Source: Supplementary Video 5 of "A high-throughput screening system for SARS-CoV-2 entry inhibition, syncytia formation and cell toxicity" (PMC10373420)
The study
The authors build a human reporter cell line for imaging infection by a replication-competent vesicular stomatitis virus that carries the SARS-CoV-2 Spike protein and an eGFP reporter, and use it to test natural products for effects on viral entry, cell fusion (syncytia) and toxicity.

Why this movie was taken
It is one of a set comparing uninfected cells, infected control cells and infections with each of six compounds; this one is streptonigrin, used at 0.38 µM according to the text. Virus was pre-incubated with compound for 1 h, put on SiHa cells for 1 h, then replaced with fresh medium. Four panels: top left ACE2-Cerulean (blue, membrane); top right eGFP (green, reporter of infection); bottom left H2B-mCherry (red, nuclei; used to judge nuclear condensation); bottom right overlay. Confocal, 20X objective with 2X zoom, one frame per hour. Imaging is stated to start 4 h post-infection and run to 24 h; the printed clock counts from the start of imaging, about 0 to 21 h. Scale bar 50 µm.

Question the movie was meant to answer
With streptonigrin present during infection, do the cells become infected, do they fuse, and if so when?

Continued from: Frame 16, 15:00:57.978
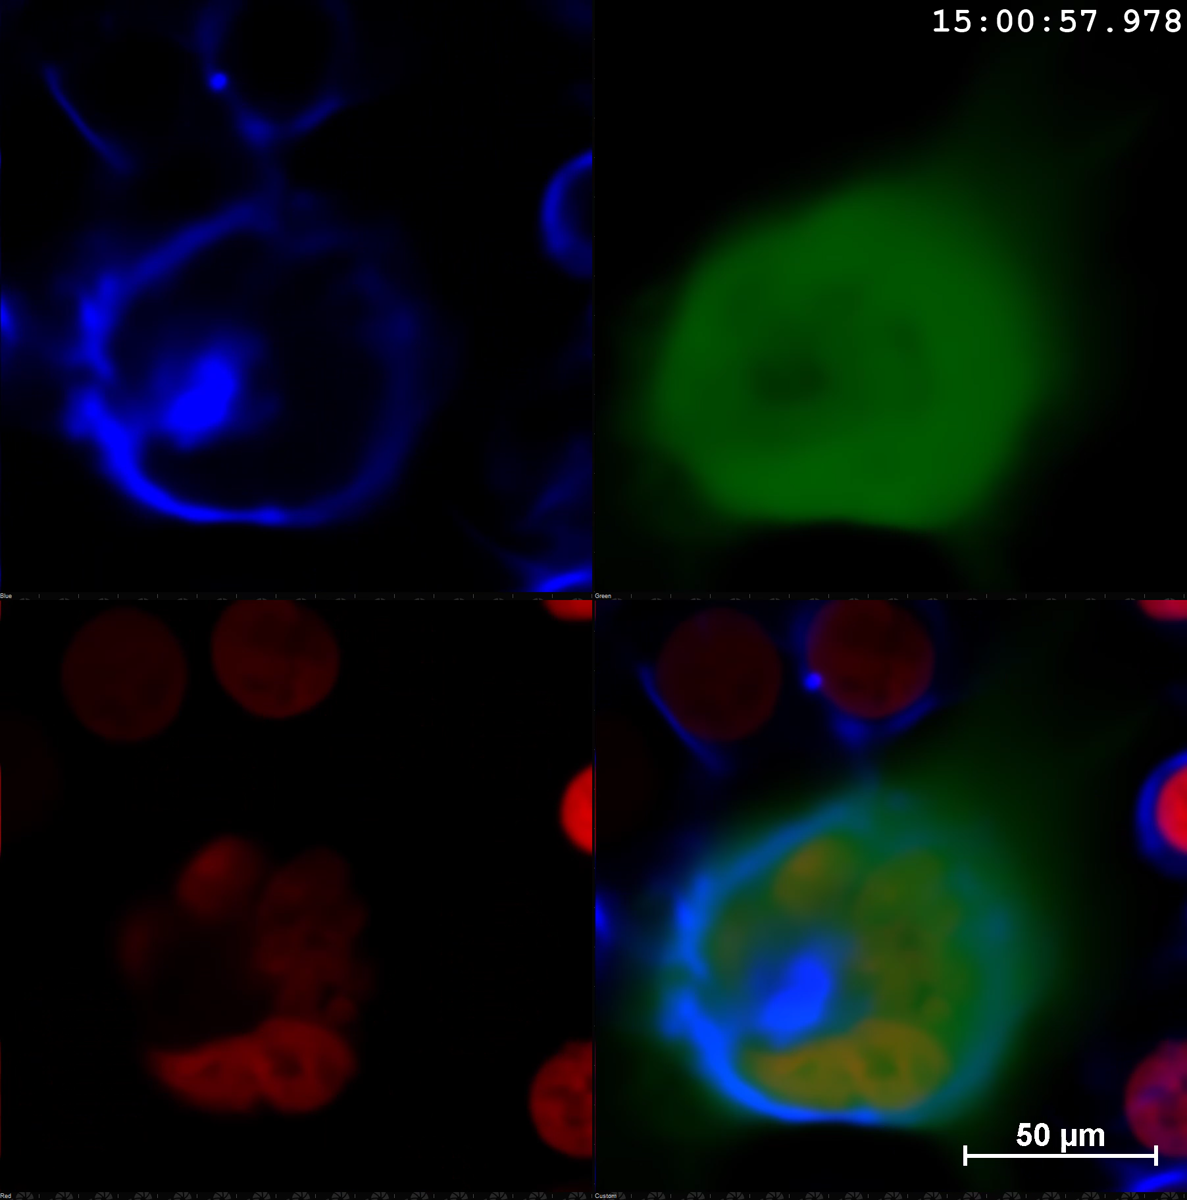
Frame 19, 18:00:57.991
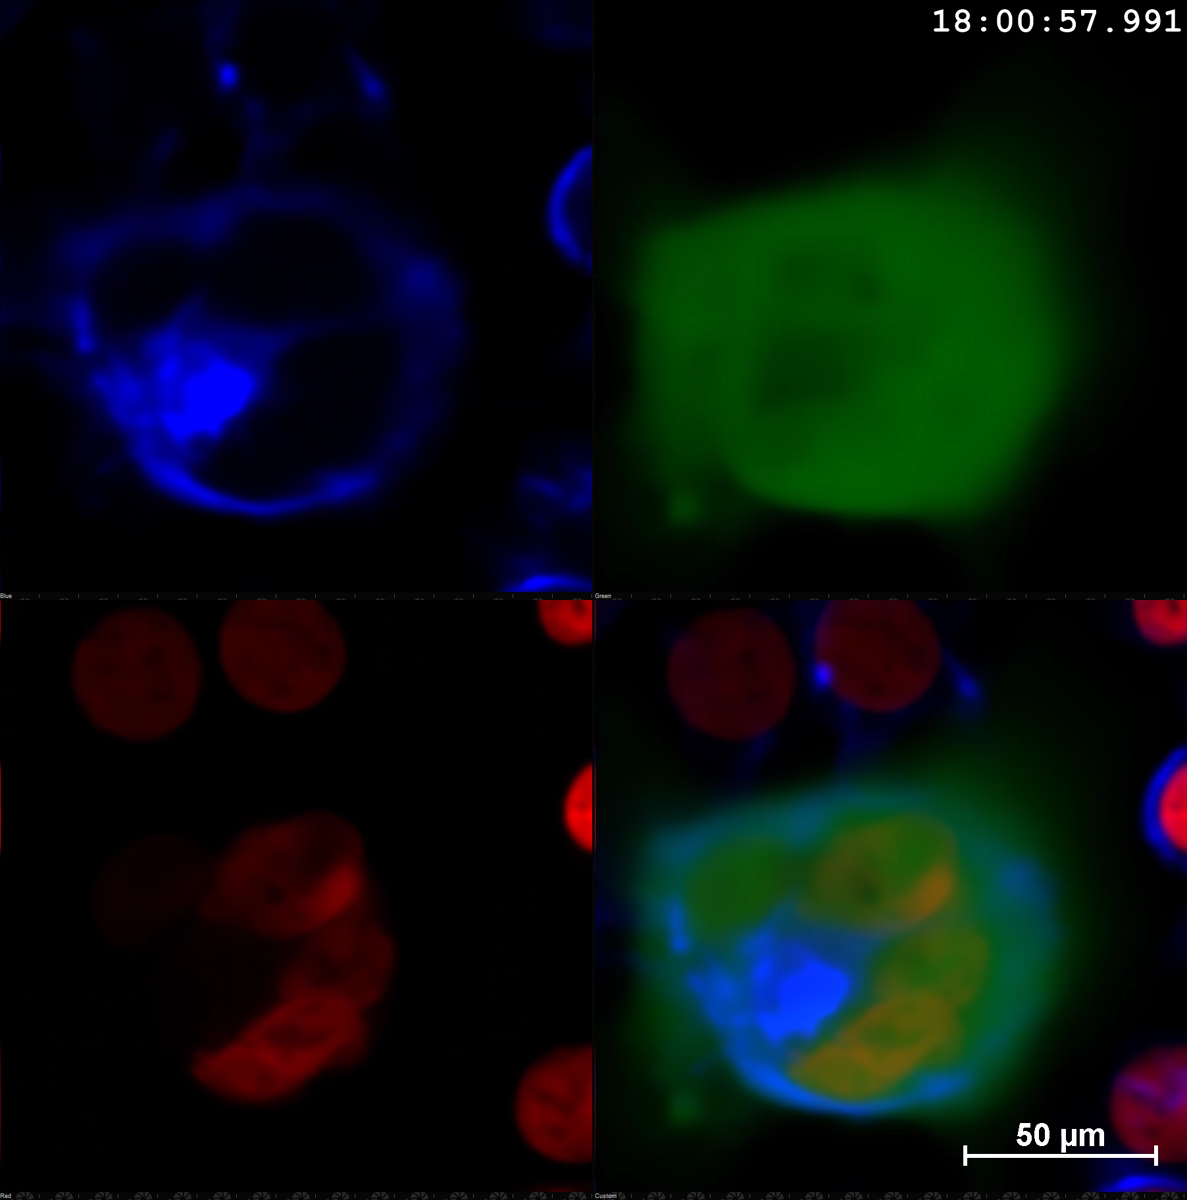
The syncytium recruits another cell, still fusing about 20 to 22 h after infection. The left-hand cell with the dim nucleus was eGFP-negative at 15 h, but by 16 h it nearly matches the mass while a dark gap still separates them. Such rapid filling suggests cytoplasmic transfer through a connection outside this plane, or from another fused cell beyond the field. By 17 h their cytoplasm is continuous, and by 18 h the dim nucleus has moved inward toward the ACE2 cluster, probably drawn by cytoskeletal motors.

That nucleus stays dim beside brighter ones, so H2B-mCherry does not equalise within an hour or two. A bright H2B-mCherry patch also appears at the edge of an upper nucleus at 18 h, perhaps the donor's nucleus grazing the section again. Both weaken rapid histone sharing as the explanation for the donor's earlier dimming.

The ACE2 cluster has largely stopped growing but becomes lobed and continuous with the lower-left rim, with strands reaching between nuclei, consistent with membrane compartments packed among them. The nuclei crowd and overlap, but none is clearly condensed. The two upper neighbours remain eGFP-negative despite the mass bordering them, while their ACE2 outlines fade.

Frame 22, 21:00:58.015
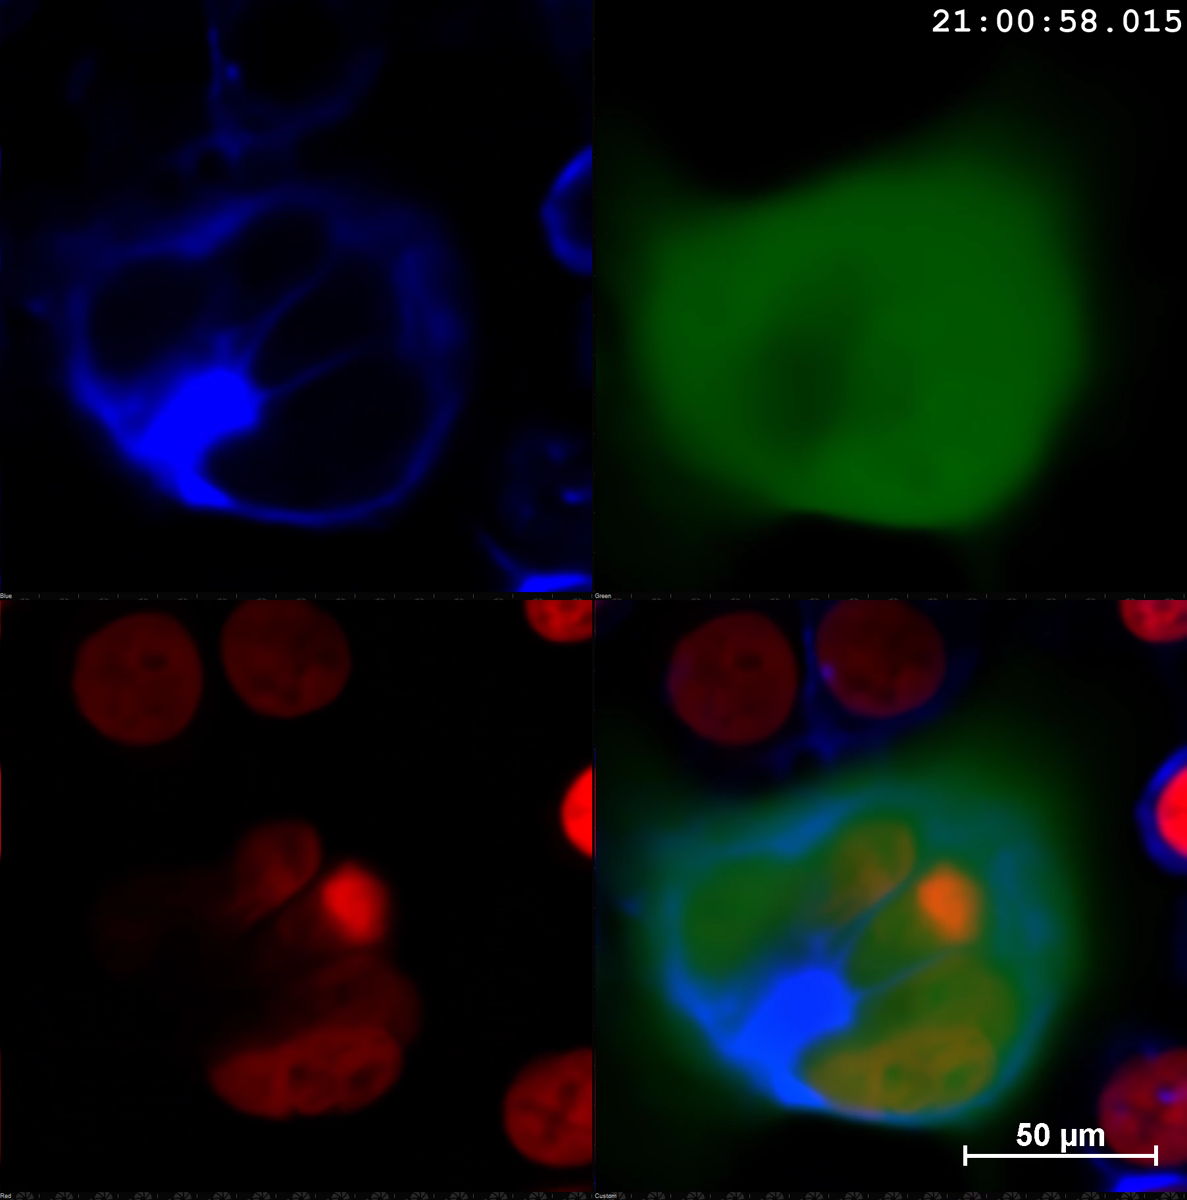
The syncytium has stopped recruiting visible neighbours and is reorganising internally. Its edge moves only slightly and its eGFP is retained, so the outer membrane has not obviously ruptured. The ACE2 cluster, continuous with the lower-left rim, stays about as large until 20 h and becomes more compact by 21 h. The ACE2 strands between nuclei, indistinct at 19 and 20 h, are sharp again at 21 h. These are probably membrane-rich cytoplasm squeezed between packed nuclei, although remnants of old cell borders are possible.

One small, intense H2B-mCherry body without visible nucleolar gaps appears between 20 and 21 h. It resembles the body that flashed into view at 13 h, lies at one end of a larger nucleus-shaped, ACE2-poor space, and arrives as the strands sharpen, so the donor's bright nucleus has most likely tipped back into the section. Condensation of one nucleus cannot be excluded, but the lowest nucleus keeps its nucleolar gaps and no fragments are seen.

The two upper neighbours remain eGFP-negative. At about 24 h after infection, streptonigrin has prevented neither infection nor fusion here; judging any partial inhibition or delay needs the untreated infected controls.

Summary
These SiHa cells display ACE2 for Spike-bearing VSV to bind. After entry, the viral polymerase drives eGFP and new Spike production, and Spike on the cell surface can fuse an infected cell to ACE2-bearing neighbours. At clock 0 h (about 4 h after infection), the cells were separate and eGFP-negative. One cell became reliably eGFP-positive at 4 h and brightened steeply by 6 h as its nucleus became transiently cleft; a fainter trace at 1–3 h is too weak to trust. An adjacent cell filled abruptly at 8 h and two more by 9 h while the donor dimmed, as expected if eGFP was shared through fusion pores. Total eGFP kept rising, so synthesis probably continued. The syncytium recruited neighbours until 16–17 h, reaching at least nine cells. Its nuclei gathered around an ACE2 cluster that appeared at 10 h, and the mass rounded up by 15 h. From 18 to 21 h it recruited no more visible cells and kept its eGFP. Nuclear condensation was not general; a small, intense H2B-mCherry body at 13 and again at 21 h is most likely the donor's bright nucleus crossing the optical section.

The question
Yes: cells became infected and fused despite streptonigrin exposure. The eGFP at 6 h shows infection clearly. Fusion probably began between 7 and 8 h (about 11–12 h after infection), was well supported by 9 h, and is unmistakable at 12 h, when several nuclei share cytoplasm without borders. The 15 and 21 h frames show the larger syncytium. Timing is good only to within about an hour, in one field and one optical plane. The study's untreated infected movie runs to a similar schedule, with reliable eGFP at 4 h and a neighbour merged by 8 h, so this field shows no obvious delay. The didemnin B movie shows that the assay can register one: eGFP emerges only after about 10 h, and the single positive cell never fuses. One field per condition cannot exclude a partial effect of streptonigrin; only one cell was clearly infected independently, and counts over many fields are needed.

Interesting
1. Cytoplasm mixed before cells merged. Several neighbours were filled with eGFP in a frame where they still looked separate, and the upper-right cell did so from 11 to 12 h before joining. Pore opening and pore expansion may thus be separate steps; in Spike–ACE2 co-cultures, cytoplasm also enters before a visible pore widens (PMC10507024). I am fairly confident of the order, less of the delay, which hourly frames and a single plane blur. Fast three-dimensional imaging, photoactivating a cytosolic protein in the donor, would test it.

2. ACE2 pooled among the nuclei. The cluster grew mainly from 10 to 16 h, then plateaued, and excluded some eGFP, suggesting packed membranes, perhaps endosomes or Golgi holding Spike–ACE2 complexes. Uninfected cells in this study can also show a small internal ACE2 spot, so fusion may partly gather resident pools. The accumulation is clear; its identity is a guess. Staining for Spike, endosomes, Golgi and centrosomes would identify it, and microtubule depolymerisation would test whether transport builds it.

3. Some neighbours resisted fusion. Two upper cells stayed eGFP-negative for hours while bordering the mass, as did cells at the right-hand and lower-right edges of the field. The upper cells' ACE2 outlines faded after 15 h, so falling receptor at the contact, limited true contact, insufficient Spike processing or declining surface Spike could explain this. I am confident they showed no visible transfer, but not that they touched. Volume imaging with surface Spike and ACE2 labelling, plus protease manipulation, would separate these possibilities.

